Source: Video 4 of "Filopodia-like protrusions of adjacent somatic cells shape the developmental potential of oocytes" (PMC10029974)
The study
Follicular cells send actin-rich, filopodia-like protrusions (transzonal projections, TZPs) across the zona pellucida, the extracellular matrix around the oocyte, to the oocyte membrane. The authors knocked out Myo10, which encodes myosin-X, a structural component of TZPs, in all mouse cell types ("Myo10−/− full"), and examined oocyte growth, form, gene expression, meiosis and later development.

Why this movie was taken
It is part of the test of meiotic maturation after growth. Oocytes were isolated from follicular cells and released from prophase arrest by removing milrinone, then filmed live at 37°C. Images are brightfield, from a spinning disk microscope; there is no fluorescent marker. Three oocytes are stacked vertically: control (top) and two Myo10−/− full oocytes (middle and bottom), each labelled in the frame. One image every 30 min, from 2 h 30 min to 18 h after nuclear envelope breakdown (NEBD). Scale bar 10 µm.

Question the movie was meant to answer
How do oocytes from Myo10 full knockout females behave during meiotic maturation after NEBD, and in what time, compared with a control oocyte?

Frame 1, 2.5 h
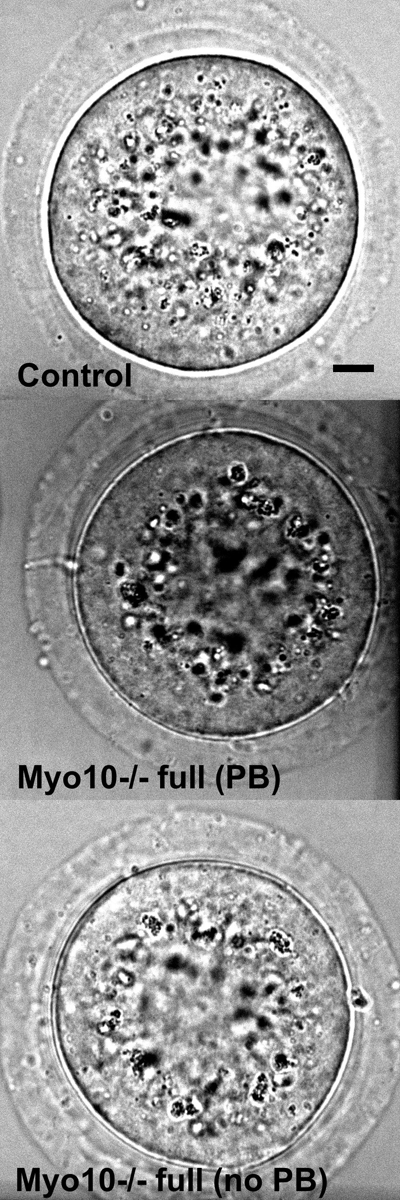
Each fully grown mouse oocyte, about 75 µm across, sits inside its zona pellucida, the matrix that follicular TZPs once crossed to feed it and hold it in contact with the follicle. High cAMP, maintained here by milrinone, holds the oocyte in prophase I. Once the drug is washed out, CDK1–cyclin B activates and the nuclear envelope breaks down. From other work, microtubules then build a spindle without centrioles over several hours, and actin helps move it to the cortex. When the checkpoint is satisfied, APC/C triggers anaphase I, and a very asymmetric division expels a small polar body before arrest in metaphase II. The experiment asks whether oocytes that grew with few TZPs, and themselves lack myosin-X, can still complete this division on time.

At 2.5 h after NEBD, all three are probably in prometaphase I: no nucleus is visible, the cells are round and fill the zona closely, and none has a polar body. The spindle and chromosomes cannot be identified without a label; in chromosome-labelled oocytes of the same study, they lie within the granule-poor centre at this time. Organelles and inclusions differ between these cells: the control's are finer and more widely scattered, whereas both mutants have coarser clumps ringing the centre beneath a clearer cortex. A labelled control in the same study has the same coarse ring, so this is probably variation between oocytes rather than genotype.

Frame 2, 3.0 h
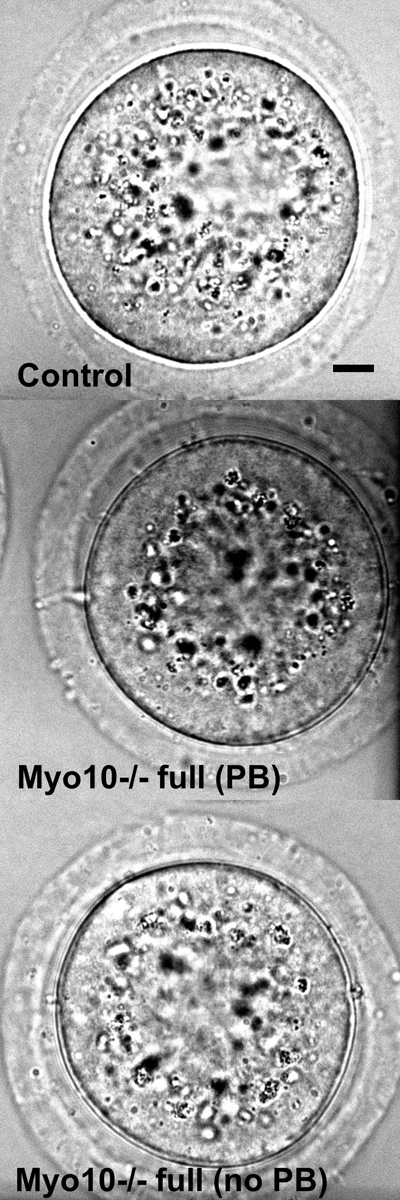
All three oocytes stay in the quiet, outwardly symmetric part of meiosis I, while their cytoplasm keeps moving inside. Each cell remains round, with no cortical bulge, furrow or polar body. That fits prometaphase, when the mouse spindle takes hours to assemble and mature, so no mutant delay can be read yet.

In the control, inclusions have shifted by a few micrometres and regrouped around an off-centre, granule-poor area that was already present at 2.5 h. The forming spindle may exclude large organelles there, but without a chromosome or microtubule label this remains a guess. The mutants' clumps also rearrange while keeping their ring-like distribution, so loss of myosin-X has not frozen the cytoplasm. In other mouse oocyte studies, actin and its motors stir the cytoplasm, and microtubules redistribute organelles during maturation. Half-hour sampling cannot separate those forces from slight rotation or focus change, nor compare their speeds between genotypes.

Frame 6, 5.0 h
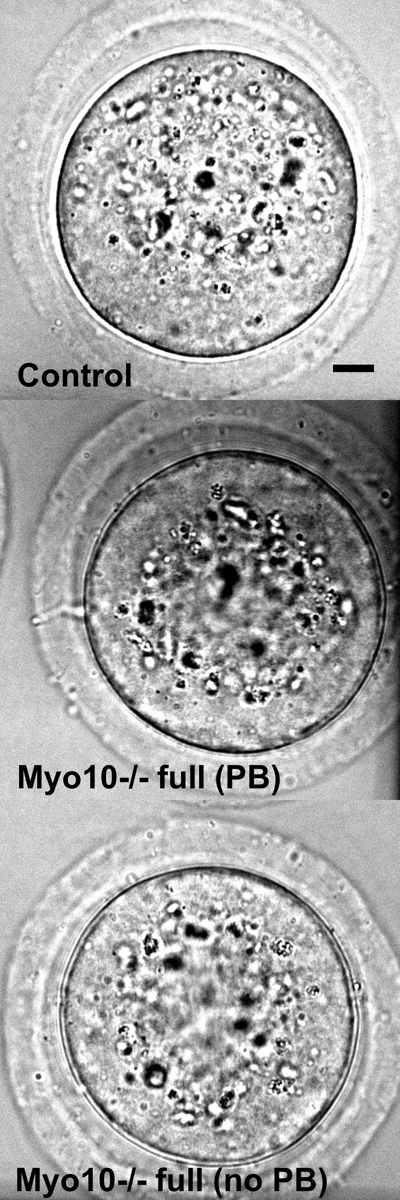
The control oocyte is repacking its organelles asymmetrically, while all three cells remain in the part of meiosis I before division. Between 3.5 and 5 h its inclusions withdraw step by step from one side of the cortex, leaving a broad granule-poor cap there and a denser population in the centre and opposite half. In other mouse oocyte studies, microtubules and motors gather mitochondria and ER around the meiosis I spindle, so a similar pull may be at work, although slow rotation of the cell could contribute.

The control's off-centre clear area fills with inclusions by about 4.5 h, which weakens my earlier guess that it marked the spindle, unless the spindle left the focal plane.

Both mutants largely keep their ring of coarse clumps, with only local shifts. Their cytoplasm is mobile but shows no comparable one-sided clearing. No oocyte has a bulge, furrow or polar body, so the timing of division cannot yet be compared.

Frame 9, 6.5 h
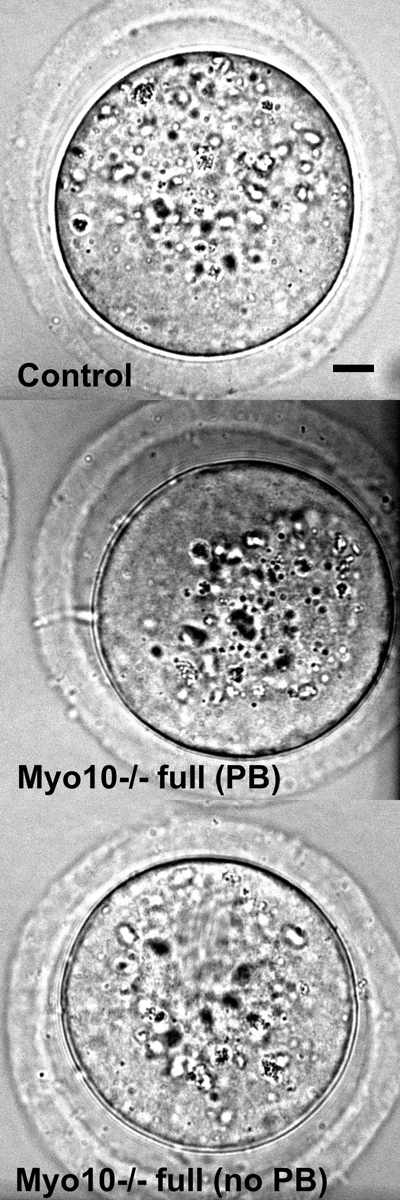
The first mutant now polarises its organelles much as the control did, so my 5 h contrast between genotypes no longer holds. Its ring begins to contract toward one side by 6 h, and by 6.5 h the clumps are packed into one half beneath the cortex, leaving a broad granule-poor region opposite. Microtubule-based gathering around an eccentric spindle is a likely cause, though rotation could contribute. The control's clear cap deepens further. One-sided packing therefore does not require myosin-X.

The other mutant keeps scattered clumps, but a smooth, granule-poor zone with faint parallel striations, roughly 15 by 20 µm, becomes recognisable from 5.5 h and shifts several micrometres from the centre toward the cortex. Its size and texture suggest a meiosis I spindle excluding large organelles and migrating, the step that actin drives in other mouse oocyte studies. Without a label this remains probable. None has begun to divide.

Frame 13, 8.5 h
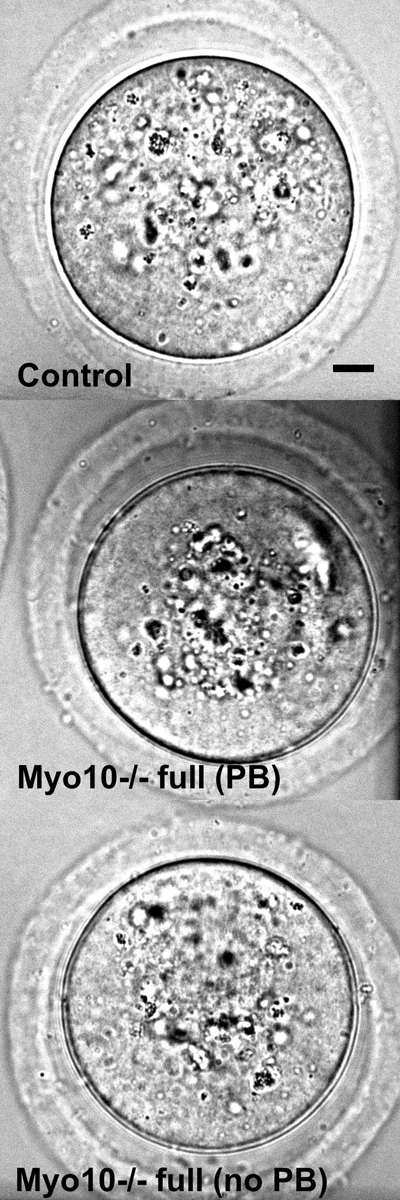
The first mutant has probably entered anaphase I and begun cytokinesis, ahead of the control, so a lack of myosin-X has not delayed this cell. Its organelles stay packed toward one side until 8 h. By 8.5 h they form a compact central mass, and a sharply refractile crescent, about 20 µm long, marks the cortex on the side where they had been packed. I read this as a polar body or its furrow seen obliquely. In other mouse oocytes, APC/C activation at about this time lets chromosomes separate, and an actomyosin ring pinches off the cortex over the spindle. The cell also shifts in its zona, so rotation could explain part of the change.

The control keeps its granule-poor cap and shows no furrow. In the other mutant, the striated zone keeps its place and its orientation toward the cortex through 8 h, then becomes faint at 8.5 h as clumps lie over it, without a bulge. Its presumed spindle therefore seems to be held near the cortex rather than lost, but only half an hour separates this cell from the first mutant's division, so arrest cannot be inferred yet.

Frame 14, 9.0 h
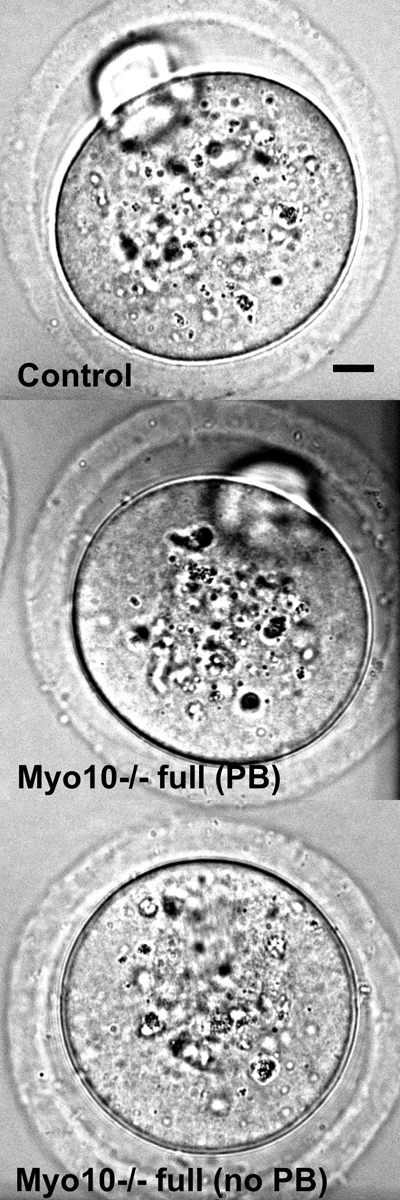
The control oocyte and the first mutant both complete the outward part of meiosis I, each carrying a polar body by 9 h. The control goes from a smooth, round cortex to a protruding polar body about 20 µm wide within one 30-min interval, so anaphase and furrowing are fast compared with the hours of spindle preparation. Its polar body emerges opposite the granule-poor cap, on the side where organelles had been packed, and they now lie more centrally. This fits organelles gathering around a cortical spindle and being kept mostly in the egg, though rotation could contribute.

The mutant's crescent has become a bulging polar body, partly out of focus, which supports the furrow reading. It leads the control by one frame, so by less than an hour, too little to mean anything in single cells. Myosin-X is therefore dispensable for asymmetric division in this oocyte.

The second mutant stays round and undivided. Its striated zone is clear again beneath the cortex, with the same orientation as before, so it probably still holds an assembled meiosis I spindle while the other two divide. It now lags both, but why its spindle has not entered anaphase cannot be seen.

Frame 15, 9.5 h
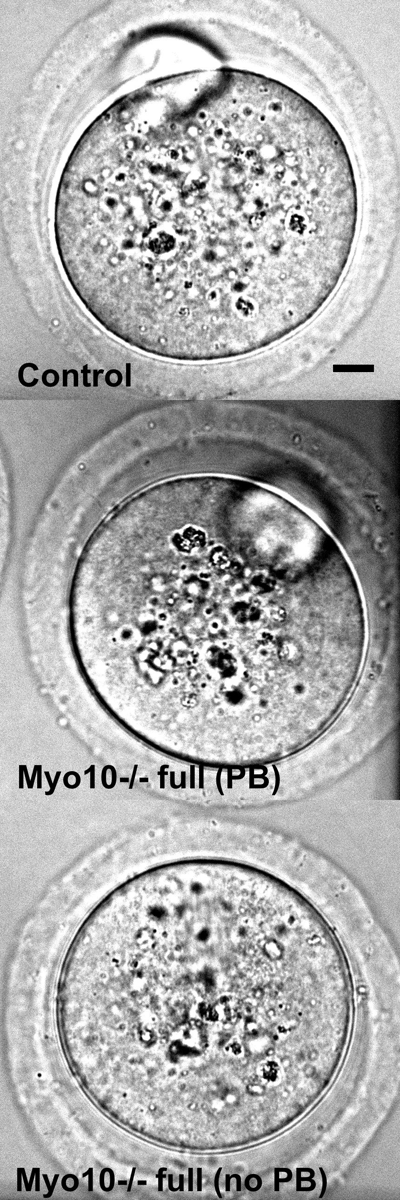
The control and the first mutant are probably finishing cytokinesis, as each polar body settles from a distorted bulge into a smoother, rounder body. The control's angular protrusion becomes a low dome in the perivitelline space. The mutant's, which overlies the oocyte out of focus, takes on a clear circular outline about 20 µm or more across. Rounding is expected as the contractile ring closes and cortical tension evens out, though a tilt of either polar body would look similar. Neither is reabsorbed, but abscission itself cannot be seen.

The control's inclusions move up to the polar body's base, while the mutant's coarse clumps stay central and rearrange. Both oocytes are probably building a metaphase II spindle, which is invisible here.

The second mutant, labelled "no PB", remains round and unfurrowed. Its striated zone persists near the cortex with a dark clump lying over it, so the presumed spindle is probably intact and off-centre. Its other clumps still shift, so its cytoplasm is active. Whether the checkpoint, a weak APC/C or a failure of the cortex holds it back cannot be seen.

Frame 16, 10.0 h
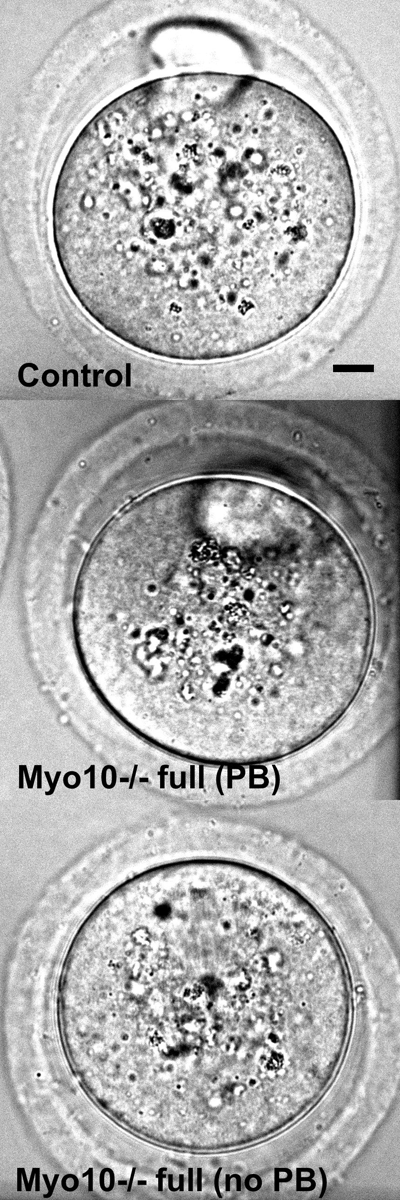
The undivided mutant probably still holds an assembled meiosis I spindle. A smooth, granule-poor zone with faint striations running toward the nearest cortex, about 15 by 20 µm, remains recognisable, with organelle clumps beside it and at its inner end. It has kept much the same place and orientation since 7 h, while clumps crossed in front of it. Its outer end lies within roughly 10 µm of the cortex, yet no bulge or furrow forms. An unsatisfied checkpoint or failed APC/C activation could explain this; in other mouse oocytes, knockdown of Cdc5L leaves the spindle normal but blocks metaphase I through weak APC/C activity [PMC8282184]. Incomplete migration and simple slowness are not excluded.

The control and the first mutant keep their polar bodies. The control's now stands as a broad, flat-topped dome, and the mutant's loses its sharp circular outline; both also shift along the oocyte surface. Tilting or continued cortical relaxation could explain this, and neither is reabsorbed. Inclusions keep rearranging in both cells, so the cytoplasm remains active after division.

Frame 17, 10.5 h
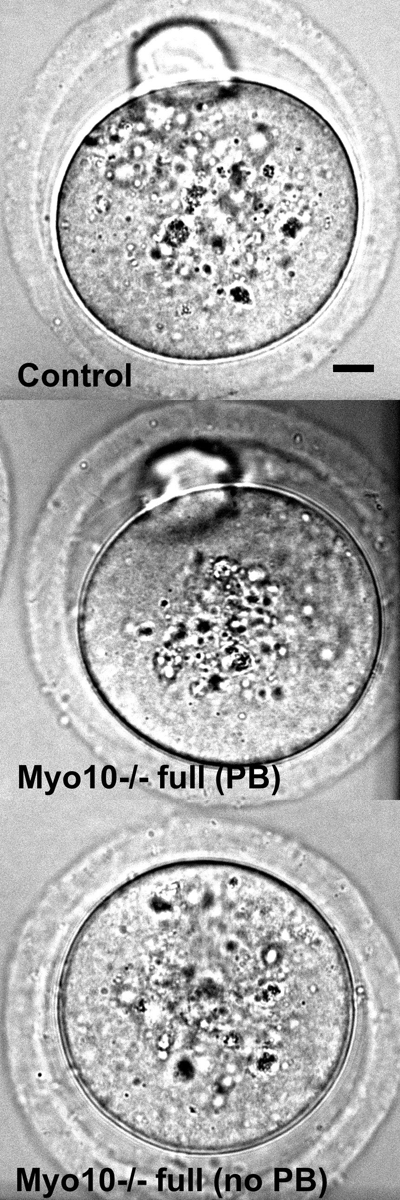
The first mutant has truly extruded a polar body. The oocyte rolls or tilts inside its zona, so the body that overlay it at 10 h now projects into the perivitelline space, seen mostly in profile and a little over 20 µm across, about the control's size. This settles the furrow reading from 8.5 h and suggests that the asymmetry of division was near normal without myosin-X. Its clumps now form a tighter central cluster beneath a granule-poor cortex, but after such a turn this cannot be read as transport alone.

The control's polar body stands taller with steeper sides, either still rounding up after cytokinesis or seen at a new tilt, and inclusions collect near its base.

The second mutant remains undivided. Its striated zone shrinks to a small smooth patch as inclusions crowd into that region, with no bulge or furrow. The presumed spindle has probably turned, left focus or been covered after more than four hours in view; anaphase is not indicated.

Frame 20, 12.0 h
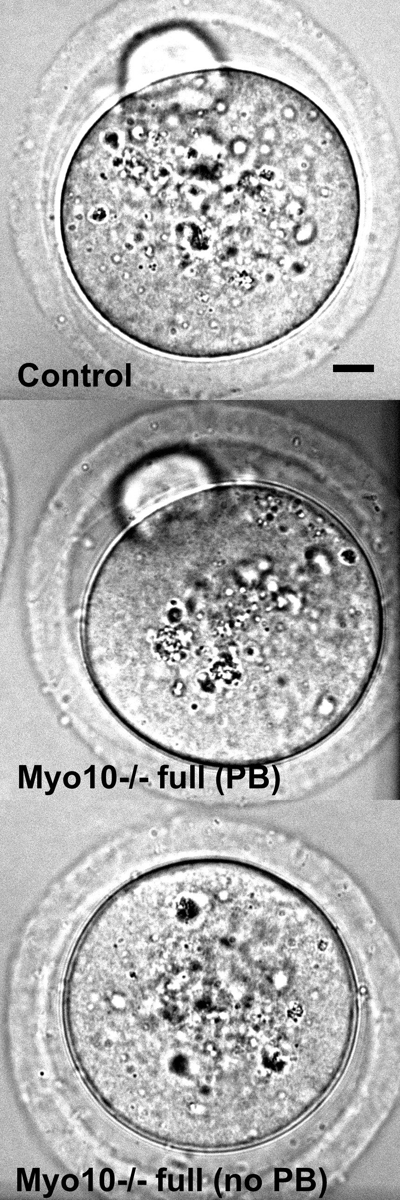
Both divided oocytes keep their polar bodies and are probably assembling or holding a metaphase II spindle. The first mutant's polar body settles into a smooth dome by 11 h and then barely changes, like the control's, so neither shows regression of cytokinesis.

The mutant's central organelle cluster loosens stepwise into an oblique band, and small granules accumulate under the cortex beside the polar body from 11 h. The cytoplasm directly beneath the polar body stays granule-poor. A metaphase II spindle there could exclude organelles; in other mouse eggs, actin-driven streaming also circulates cytoplasm around this cortical domain. Slow rotation could likewise bring granules into focus. In the control, inclusions instead gather in the half bearing the polar body, and the opposite cortex clears, so the two divided cells share no single pattern.

The second mutant still has no furrow, about three hours after the control's polar body appeared. Its clumps shift locally. A smooth patch is doubtful at 11 h and no striated zone is recognisable by 12 h, so its spindle can no longer be followed. Prolonged meiosis I is increasingly likely, but permanent arrest is unproven.

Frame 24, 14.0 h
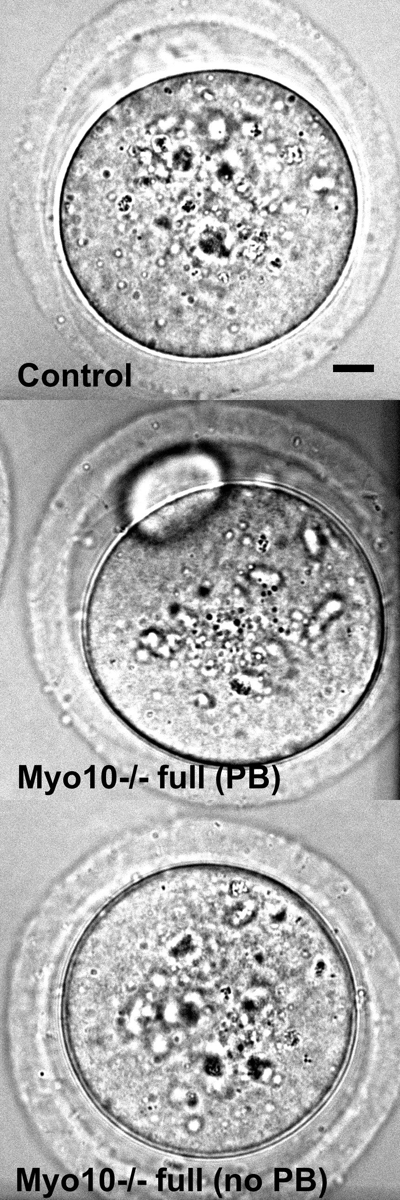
The control's polar body probably lyses, while its oocyte stays intact. Between 12.5 and 13 h, about four hours after extrusion, its sharply refractile dome is abruptly replaced by a pale, ill-defined remnant in the same part of the perivitelline space, still there at 14 h. Loss of membrane integrity and leakage of cytoplasm would lower its refractility this way. Fusion back into the oocyte is less likely, since a remnant persists and the cortex stays smooth; a focus change is not fully excluded. In two labelled control oocytes of the same study, the polar body likewise disappears abruptly within about three hours of extrusion, in one leaving a clearly granular remnant, and the egg keeps its chromosomes or its second spindle, so this does not undo the completed division.

The first mutant keeps its refractile polar body, which becomes briefly angular at 13 h, then oval and more overlapping with the oocyte, as if its cortex deforms or it tilts. Its central clumps loosen into small granules.

The second mutant's clumps keep rearranging, but it forms no furrow, five hours after the control's extrusion. Mobile cytoplasm without division strengthens the case for a meiosis I block, whose cause remains hidden.

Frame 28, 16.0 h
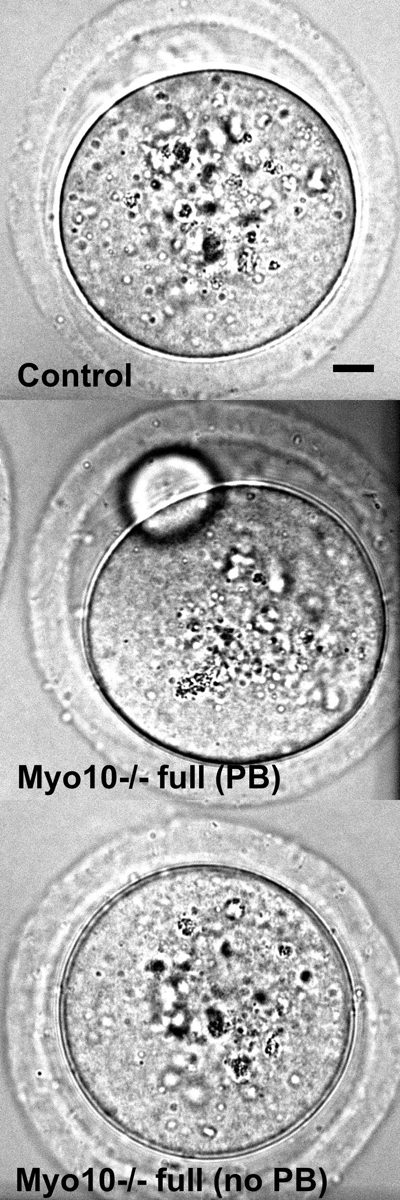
The two divided oocytes look settled, probably in metaphase II arrest: neither shows a second polar body or a reformed nucleus, as would follow spontaneous activation. In other vertebrate eggs, Emi2 holds this arrest by blocking APC/C until fertilisation [PMC11811201]. The control's cytoplasm also becomes much quieter: its inclusions, which reshuffled between frames until about 14 h, keep nearly the same arrangement from 15 h on. Weaker cortical and cytoplasmic actin forces in the arrested egg could do this, as could failing metabolism; the movie cannot tell them apart. Its polar body remnant barely changes.

The first mutant shows no such quieting. Its polar body goes stepwise from an oblique oval to a nearly circular body about 20 µm across, still refractile more than seven hours after it appeared. Relaxing cortical tension would round it like this, though a tilt would look similar. Its granules gather centrally and away from the polar body, widening the granule-poor cytoplasm beneath it.

The undivided mutant still forms no furrow, seven hours after the control's extrusion. Its vesicles and clumps drift inward from one side, so organelle transport, or slow rotation, continues without division. A meiosis I block remains the likeliest reading.

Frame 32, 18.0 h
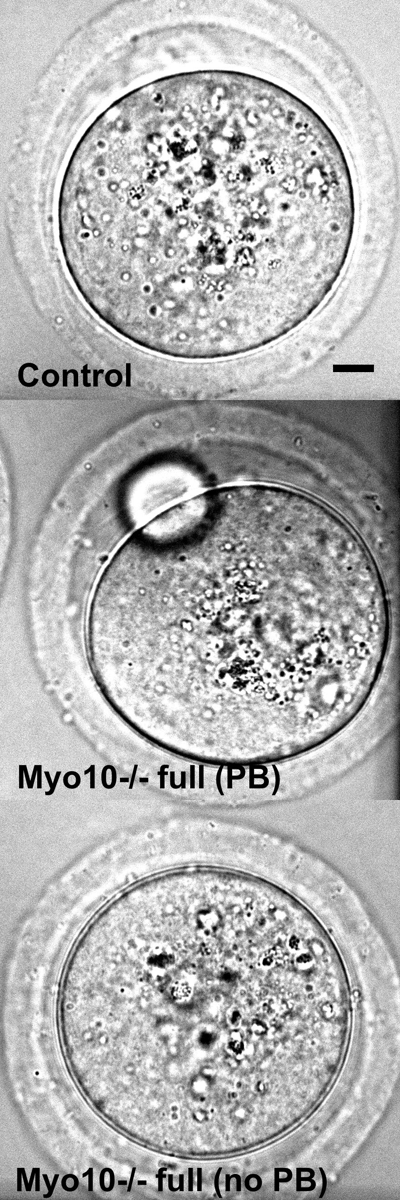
The second mutant ends the movie without having divided, nine hours after the control's extrusion, so it has failed to extrude a polar body within the filmed period rather than merely lagging by an hour or two. Its clumps still change neighbours every half hour and by 18 h lie more dispersed, so the cell remains active. No furrow or reformed nucleus appears. Metaphase I arrest is the likeliest cause: in another full-knockout oocyte of this study without a polar body, labelled chromosomes stay together on one metaphase plate to 18 h. For this cell, chromosome separation without cytokinesis cannot be excluded without a label.

The other two oocytes look stably arrested, probably in metaphase II. The first mutant keeps its round polar body, while its granules regroup into a loose arc away from it; the control's inclusions stay almost in place.

Myosin-X is thus not strictly required for timely, asymmetric division, yet one mutant fails. That failure could reflect poor growth with few TZPs, loss of the oocyte's own myosin-X, or ordinary variation between oocytes. Three cells cannot separate these or give a failure rate.

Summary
A mouse oocyte leaving prophase I breaks down its nuclear envelope, then spends hours building a spindle and moving it to the cortex. APC/C then triggers anaphase, and an actomyosin ring pinches off a small polar body. These steps are known from other work; without labels, this movie shows only organelles and cell shape.

All three oocytes stayed round from 2.5 to 8 h while their organelles kept moving. The control's packed to one side by 5 h and the first mutant's by 6.5 h. The second mutant showed a striated, spindle-like zone from 5.5 to 10 h, nearly continuously, which settled near the cortex. The first mutant probably began cytokinesis at 8.5 h, and both it and the control carried a polar body by 9 h. The control's polar body probably lysed between 12.5 and 13 h, while the mutant's was still refractile at 18 h. The control's cytoplasm became quiet from about 15 h; both mutants' stayed mobile. The second mutant never divided. The divided pair are probably in metaphase II.

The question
The movie answers partly. It shows two outcomes among full-knockout oocytes: one extruded a polar body of near-normal size on the control's schedule (8.5–9 h, confirmed in profile at 10.5 h), while the other extruded none by 18 h. Maternal and oocyte myosin-X are therefore not strictly required for timely, asymmetric division. The undivided cell fits a meiosis I block, probably in metaphase I. Its stage is unproven here, but two labelled no-polar-body knockout oocytes of the same study support this reading: one keeps a bipolar, off-centre spindle to 14.5 h, and the other a single chromosome plate to 18 h. The oocytes appear chosen by outcome, as their labels suggest, so these three cells cannot give a failure rate, a typical delay or a cause. NEBD itself precedes the first frame.

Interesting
1. The undivided mutant's striated zone, about 15 by 20 µm, approached the cortex by 6.5 h and stayed near it to 10 h, while the other two cells divided. If it is a spindle, assembly and most of migration succeeded, and the failure lies at the checkpoint, APC/C or cytokinesis. The labelled companions make failure before anaphase likelier. Confidence is moderate. Securin or cyclin B1 reporters, with checkpoint inhibition by reversine, would separate an unsatisfied checkpoint from weak APC/C.

2. The control's inclusions nearly stopped rearranging after 15 h, whereas both mutants' did not. Lasting mobility might mean altered cytoplasmic forces, but in the chromosome-labelled movie the undivided mutant and, more weakly, the control quietened late, so confidence in a genotype effect is very low. Tracking inclusions at short intervals in many oocytes, with actin and microtubule drugs, would test it. The coarse clump ring in both mutants at 2.5 h is no better a marker: a labelled control has it too.

3. The control's polar body faded about four hours after extrusion, while the mutant's lasted at least nine. Two labelled controls also lost theirs within about three hours, and their dividing mutants kept polar bodies longer, so the pattern may be more than chance. Confidence is low, with three controls and three mutants and different labels. Propidium iodide and annexin V imaging in many eggs would test it.

